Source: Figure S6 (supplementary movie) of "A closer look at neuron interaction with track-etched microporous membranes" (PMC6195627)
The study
The authors culture human SH-SY5Y neuroblastoma cells, differentiated into neuron-like cells with retinoic acid, on track-etched polycarbonate membranes (20–25 µm thick, flat, with straight channels of uniform diameter, 0.8 to 5 µm in the main experiments). They study how cells and neurites interact with the pores, using fluorescence and electron microscopy of fixed samples and some live recordings.

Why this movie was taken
It is one of a set of live recordings (Figures S2–S6) complementing the still images of cells on porous membranes. It is a single greyscale transmitted-light view with no visible fluorescent marker, 301 frames. The cells are presumably SH-SY5Y; the movie's caption does not state the cell line, pore diameter, seeding density or frame interval. A white scale bar is at lower right, but its length is not given. No clock is printed in the two frames seen.

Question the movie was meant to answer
How do a live cell and its processes move and change shape on a porous membrane, and how do they behave around pores?

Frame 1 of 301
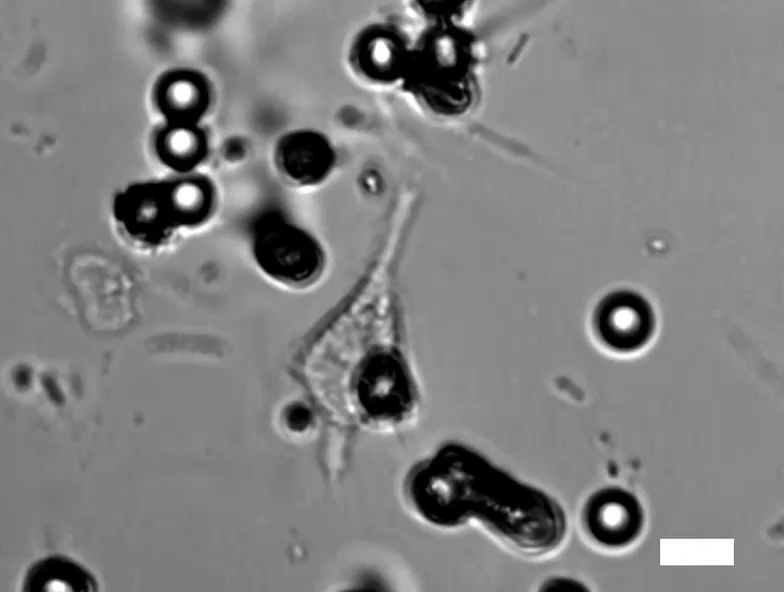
A single living cell, presumably a neuron-like SH-SY5Y, is attached to a porous polycarbonate membrane and polarised along one axis. Its granular body, packed with organelles and vesicles, tapers into one long process, and a shorter, blunter process leaves the opposite end. In cells of this type, microtubules support such processes and carry cargo along them, while actin assembly at the tip and adhesion to the substrate drive extension. Myosin-driven contraction pulls them back when adhesion fails.

The membrane offers flat plastic interrupted by openings. The uniform dark discs with bright centres are most likely channels seen end-on, and the paired or elongated ones merged or tilted channels, although without a label some of the darker, textured bodies could be rounded cells or debris. One such disc coincides with the base of the cell body, so the soma probably lies over a pore, but this view cannot show whether cytoplasm enters it.

The recording can therefore test whether the cell treats an opening as an anchor, an obstacle or an entrance. For now the cell is spread, with a continuous outline and no obvious blebs, consistent with a living, adherent cell. Whether its processes are advancing, retracting or simply holding cannot be judged from one frame.

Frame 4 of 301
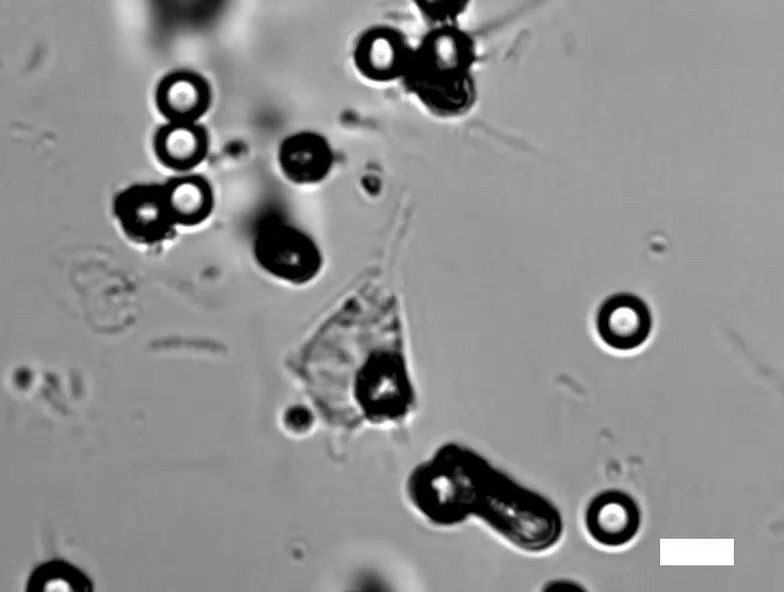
The cell is holding its position and shape: the soma stays wedged over the same opening, and the long process still reaches the same point on the membrane. Its apparent thinning, and the fading of the short process, come from a focus shift that also alters the bare pores and surface scratches, so they are not evidence of retraction. A stable outline suggests that adhesion and cortical tension are balanced for now, though the unknown frame interval means this could be only a brief pause.

At this focus the long process appears as two faint parallel edges with little granular content, while the organelles crowd the soma and its tapering neck. A dark granule at the neck becomes more distinct once focus has nearly settled, possibly a vesicle or organelle shifting. The pore under the soma has a more irregular rim than the isolated bare pores. Cell material at its mouth could cause this, but so could refraction through the overlying soma, so entry remains unproven.

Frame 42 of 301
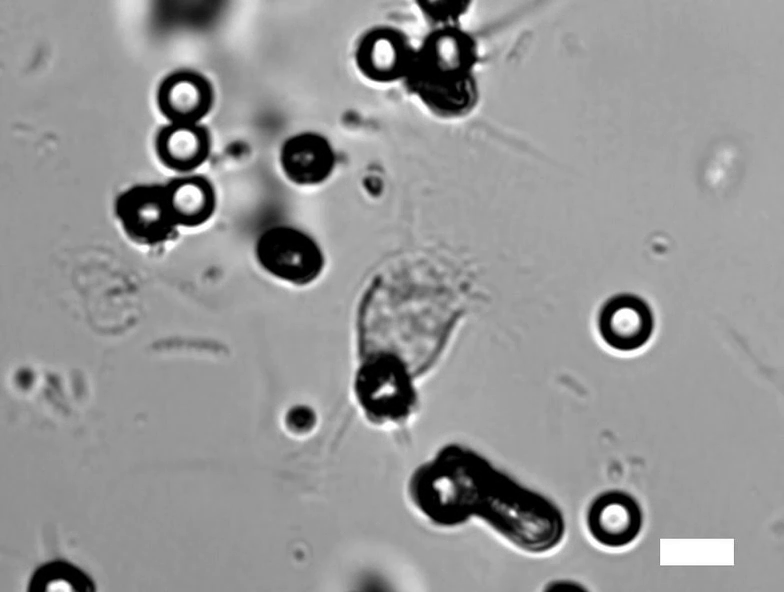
The cell is migrating, so the earlier stillness was only a brief pause. Its flank beside the pore drew in first, gradually. Later the opposite end broadened into a blunt, granular front with a ragged margin and fine projections, and the soma swung round and moved beyond the opening. Actin assembly probably pushes this front while myosin contraction draws in the flank.

The long process did not lead this movement by extending. It swung slightly upright, then faded to a faint trace as the body advanced over its base, so it was probably partly absorbed or withdrawn. The short process behaved differently. From about frame 12 its end opened into a thin fan whose faint ridges rearranged from one frame to the next, and as the soma drew away a two-edged shaft appeared between fan and cell. Such ruffling suggests a growth-cone-like, actin-rich tip still active at what has become the rear, so the cell was protruding at both ends; fibres merely left stuck to the plastic would not be expected to remodel this way.

The cell still narrows to the pore, as if tethered there. The rim remains irregular with most of the soma now off it, which weakens refraction through the soma as the explanation. Residual cell material could cause this, but some bare pores nearby also have lobed outlines, so a malformed pore fits at least as well. Entry is unproven.

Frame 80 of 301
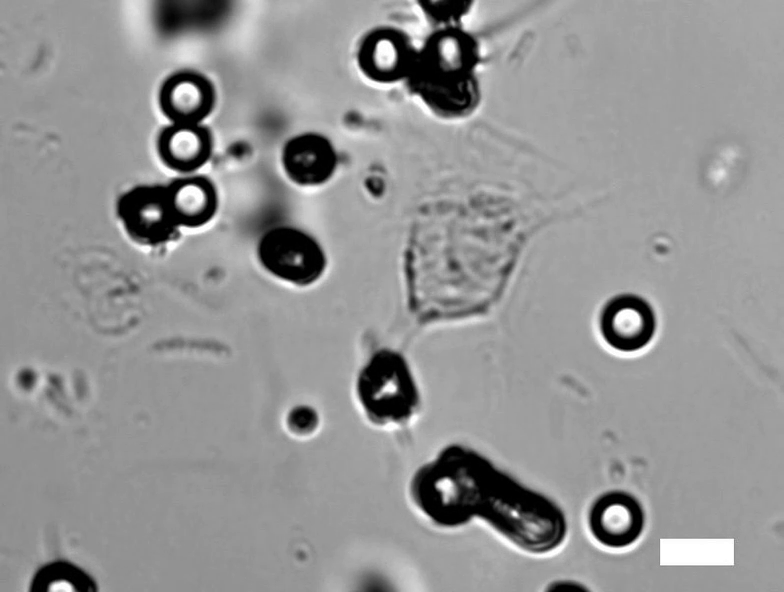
The cell has pulled its body clear of the pore, but a slender link still joins its rear to the rim. Its ruffled, granular front first spread obliquely away from the opening. The rear then slid off the rim, and its last broad contact narrowed into the link, which lengthened as the soma moved on. The smooth, sharply outlined rear suggests a cortex under tension, with myosin probably drawing the body forward faster than this adhesion can release.

The trailing process on the other side of the pore has meanwhile been lost. Its ruffling fan folded up first, leaving a narrow shaft with a closed tip; the tip held for several frames, then let go and drew back to the rim. Withdrawal from the free end suggests a process being reeled in after its tip lost adhesion. Spontaneous growth-cone collapse followed by neurite retraction is known in NG108-15 neuroblastoma cells, where RhoA activity rises as edges retract (PMC4549648); nothing here reports RhoA. The broad front became straighter, and one corner tapered into a fine process, so protrusion is probably concentrating there.

The pore therefore acts as a persistent trailing anchor, but not one strong enough to hold the soma. The rim stays irregular with the soma gone, so refraction through the soma cannot explain it; residual material or a malformed pore could. Whether the link enters the channel or only grips its edge is unresolved.

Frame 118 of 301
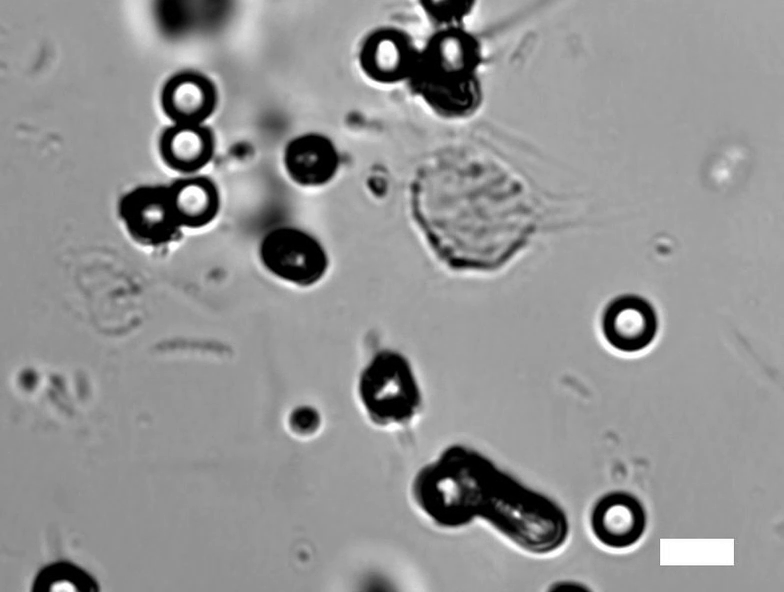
The cell has broken its tether to the pore and reeled in its tail. The link first resolved into a short, two-edged tube, then its far end let go and drew back into a blunt, loop-like stub on the rear, which the soma soon absorbed. Such recoil fits a membrane tube under tension whose adhesion gave way, with membrane tension and actomyosin contraction both probably contributing. A dark granule appeared briefly where the stub vanished, perhaps gathered cytoplasm or folded membrane.

The rear then advanced somewhat faster and rounded off, suggesting that the anchor had been slowing it. At the front corner, the single tapered process shortened and gave way to several fine projections, so the cell is probably replacing one dominant process with filopodium-like probes or leaving retraction fibres.

The pore therefore held the cell only temporarily. Its irregular rim and small neighbouring stub persist unchanged, so they do not depend on the tether, and the clean release gives no sign of a deeply inserted process, though shallow entry cannot be excluded.

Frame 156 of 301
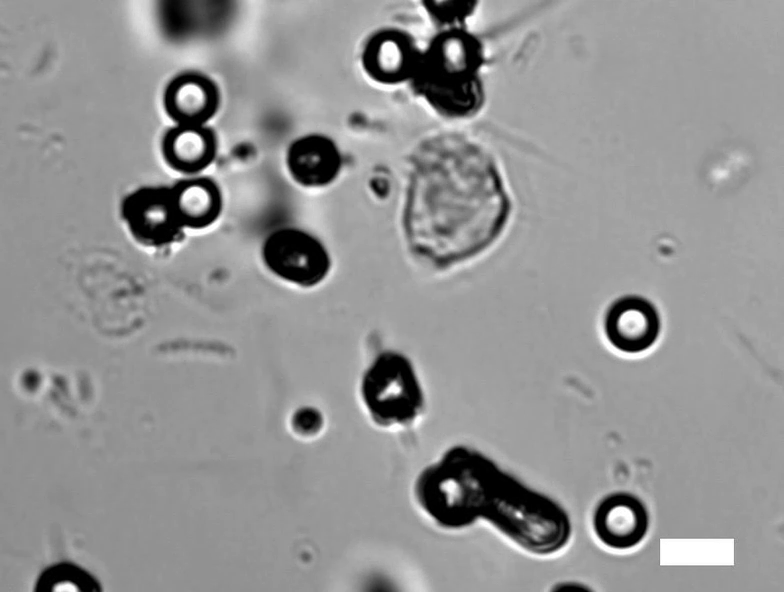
The cell has given up its side-facing process and is now polarised along the line from the vacated pore to the merged pores, the direction its body was already taking. The corner bearing fine projections first tapered again into a process, which shortened abruptly, put out a few short projections once more, and then rounded off within a frame or two. By the end the projections were nearly gone and the flank was smooth and sharply outlined, as expected if adhesions released there and myosin tightened the cortex. The bare pores stay equally sharp, so focus does not explain it.

The rear was not simply following. For about ten frames it put out a fine strand reaching back almost to the stub beside the vacated pore; the strand changed angle and faded. The rear margin then crept back outward a little and grew short, ragged projections. This fits brief, exploratory protrusion from the rear, although a loosened fibre is possible for the strand.

The body has narrowed and elongated, with its granular, soft-edged end edging closer to the merged pores and its opposite end a ragged point. Actin assembly is probably strongest at the granular end, though with the rear also extending, sustained migration is not assured. A narrow gap still seems to separate the cell from the merged pores, so attraction to them is unproven.

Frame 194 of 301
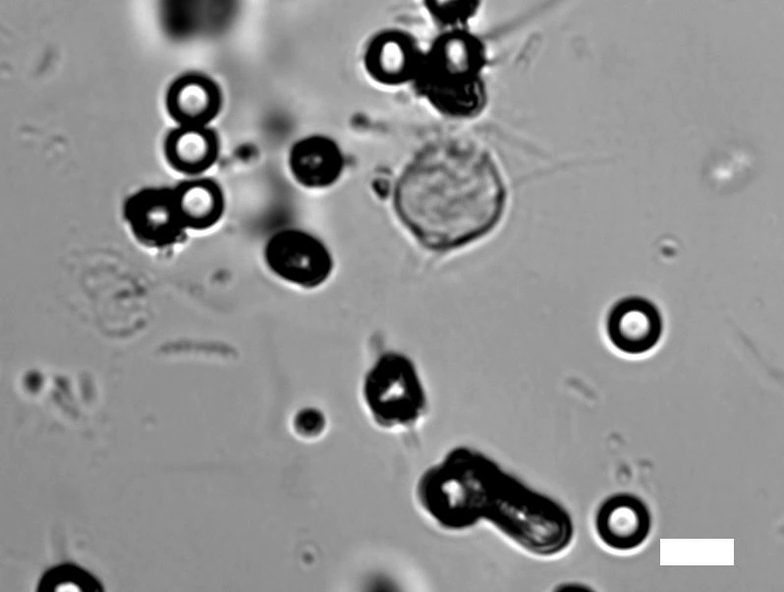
The cell has rounded up and largely stalled instead of migrating on to the merged pores. Its pointed rear drew in first, leaving a smooth, sharply outlined arc, while the granular front made no lasting advance. Myosin has probably tightened the rear cortex faster than actin assembly could build a stable front. The front still remodels, with dark granules and irregular folds coming and going there, so the cell stays polarised, but a gap to the merged pores remains. The soma has instead edged sideways by about a seventh of its width, almost to a small fixed body that lies on the membrane near the bare round pores; contact is uncertain.

From the opposite flank, fine strands became visible, and one now reaches about a cell diameter across bare plastic. It has swept through a wide angle, with its far end free to move, which fits a mobile filopodium better than a retraction fibre pinned at its far end, although a loosened fibre could also swing. A few short projections have reappeared at the rear. The smooth outline without obvious blebs suggests a contractile pause rather than cell death, but does not rule out early detachment.

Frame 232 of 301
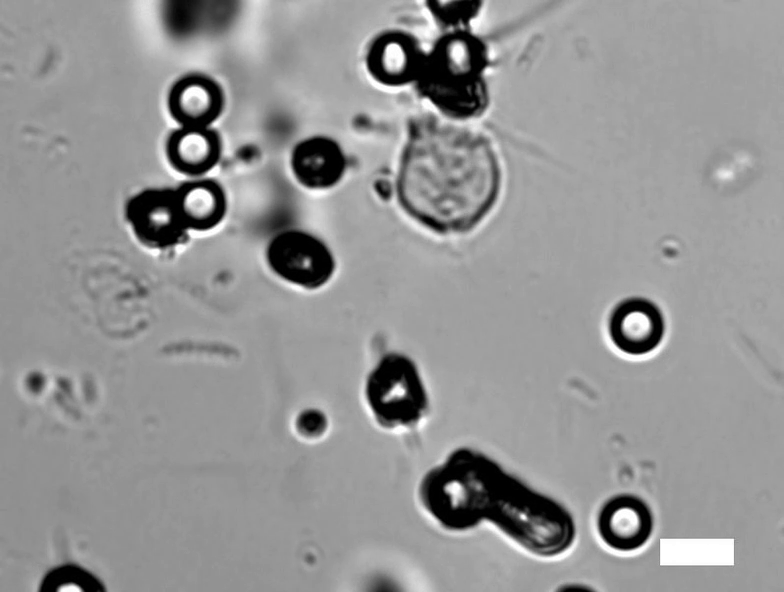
The cell has resumed its advance and brought its front up to the merged pores, so the rounding was a pause and not the start of detachment. The granular front filled most of the remaining gap, and late in the interval one corner rose into a dark, knobby lobe that sharpened into a short point beside the pore cluster. Actin assembly is probably concentrating at this corner. Contact looks likely, but the pores' optical halo hides the interface, and nothing shows cytoplasm entering.

The rear followed in steps. It first tapered to a ragged, open-looking tip with short strands, while a dark thickening formed beside it, perhaps folded membrane or compressed cortex. The tip then drew in, leaving a closed, sharply outlined rim, as expected if the last adhesions let go under myosin tension. Front and rear therefore moved together, giving a modest net shift.

The longest side strand vanished early, which fits a transient filopodium, though detachment or lifting out of focus is also possible.

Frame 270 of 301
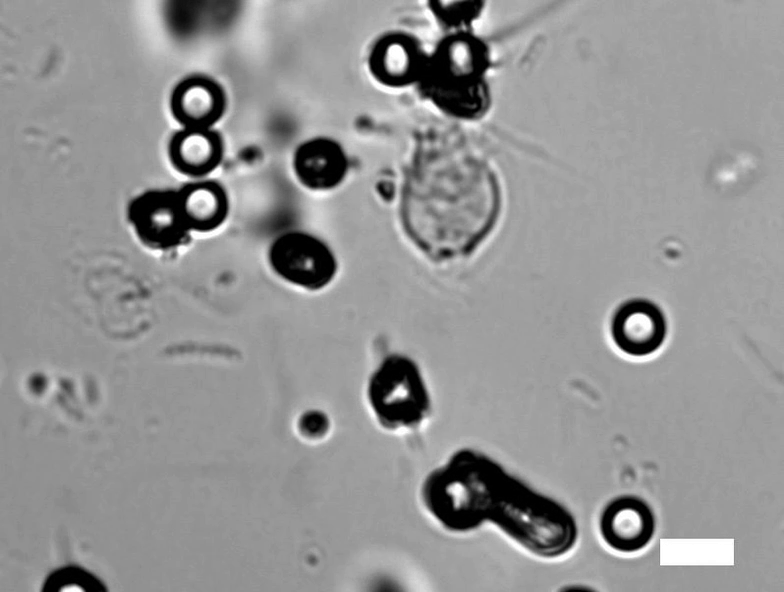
The cell is backing away from the merged pores instead of settling there. The smooth pole, which had been its rear, first opened into a small ragged tip, then advanced over bare plastic, slowly at first and faster near the end. The broadest part of the soma followed, so this is more than one pole stretching. Faint fringes now lie beyond the tip, possibly a thin lamella, and dark granules mark its edge. Actin assembly has probably restarted there, although contraction at the pore end could also push cytoplasm into a relaxed cortex.

The pore-facing end has narrowed into a granular neck, and its knobby lobe has broken up into small irregular projections. The neck still reaches toward the cluster, so it may adhere there, but earlier contact was evidently not enough to hold the soma.

The straight, fine line beside the neck is a mark on the membrane that was there before the cell arrived, so it gives no evidence of a retraction fibre. No clear strand is seen stretched between the withdrawing body and the pores.

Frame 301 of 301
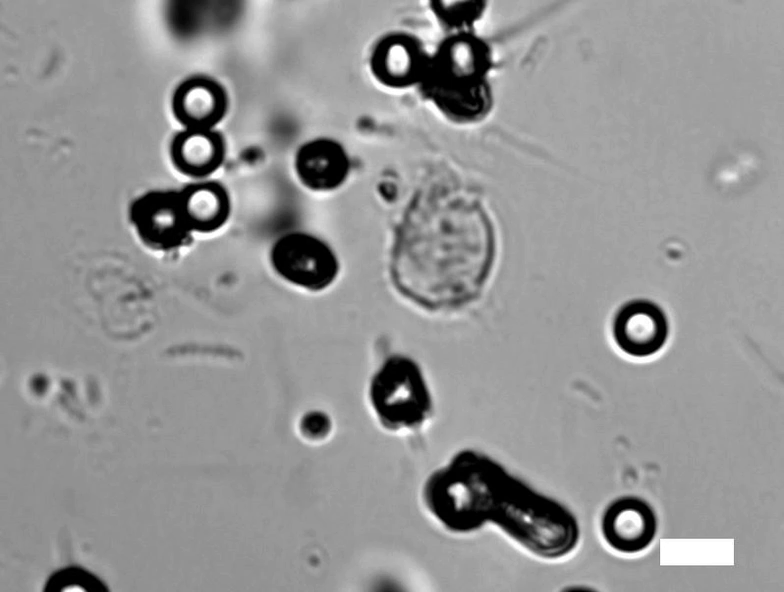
The cell has fully reversed and moved away from the merged pores as a whole, travelling roughly half its own diameter, which confirms that the former smooth rear is now the front. This front remodels as it goes: a ragged tip opened, a dark thickening formed beside it and thinned along the edge, then a sharper tip and inner folds appeared before the margin rounded off. Repeated actin-driven protrusion and membrane folding probably account for this, with myosin helping to bring up the rear.

The pore-facing neck shrank to a small knob, briefly stretched into a narrow lobe, then drew into faint, irregular remnants as the gap widened. The cell pulls no obvious thick process out of the cluster, so any contact was probably superficial, although fine strands could be missed.

The rim and stub of the pore first occupied are unchanged long after the cell left. A bare round pore nearby has carried a similar side stub throughout, so these are more likely features of the membrane than material the cell abandoned. Across the recording, pores acted at most as temporary holds, with no demonstrated entry.

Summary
A neuron-like cell moves by balancing actin-driven protrusion, adhesion to the plastic and myosin contraction; these molecular roles are inferred, since nothing is labelled. At frame 1 the cell is bipolar, with its soma over a pore and one long process. By frame 42 it has lost that shape: the soma has swung past the opening behind a broad granular front, while its short rear process carries a ruffling, fan-like tip. That tip collapses and the process is reeled in by about frame 63. By frame 80 only a slender link joins the cell to the pore, and by frame 118 this tether has let go and been absorbed. The cell then drops its side-facing process (frame 156), rounds and stalls near the merged pores (frame 194), and advances until its front probably touches them (frame 232). It backs off by frame 270 and moves a further half-diameter away by frame 301, with its former rear now leading. The frame interval is unknown, so speeds cannot be given.

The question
The movie answers this partly. It shows clearly that the cell migrates, exchanges a neurite-like shape for a compact, broad-fronted one, and reverses direction (frames 1, 42, 156, 232 and 301). Its processes are transient: the long one is a faint trace by frame 42, the short one is gone by about frame 63, and later projections appear, sweep about and withdraw. Pore behaviour is less certain. One rim held the rear until frame 98 or 99, after which the rear advanced about twice as fast, and probable contact with the merged pores near frame 232 did not retain the cell. The vacated pore's irregular rim and side stub stay unchanged, and a bare pore nearby has a similar stub, so these are probably membrane features and not cell remnants. No entry was demonstrated, but a view along the pore axis cannot exclude shallow entry. One cell cannot establish a general response or a pore-size effect.

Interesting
First, the cell loses its long process as the soma advances over its base (frames 1–46). It may be reverting from a neurite-bearing to a migratory state, or the process may never have been a stable neurite. The shape change is certain, its meaning is not. Tubulin and actin reporters, with neurite markers stained afterward, would test this.

Second, the short process opens a ruffling fan at its tip while the soma is leaving in the opposite direction (about frames 12–45), then collapses and retracts. It may be a growth cone losing a contest between two fronts, or a lamella reacting to stretch as the soma pulls away. The remodelling is clear; its growth-cone identity is not. An actin reporter with a RhoA sensor, or blocking myosin, would test whether contraction ends it.

Third, the cell reverses after probable contact with the merged pores (frames 232–301). Edges may destabilise protrusion by limiting adhesion, or the reversal may be spontaneous. The reversal is clear, its cause is not. Tracking many cells on porous and pore-free membranes, with a Rac or RhoA sensor, would test this.

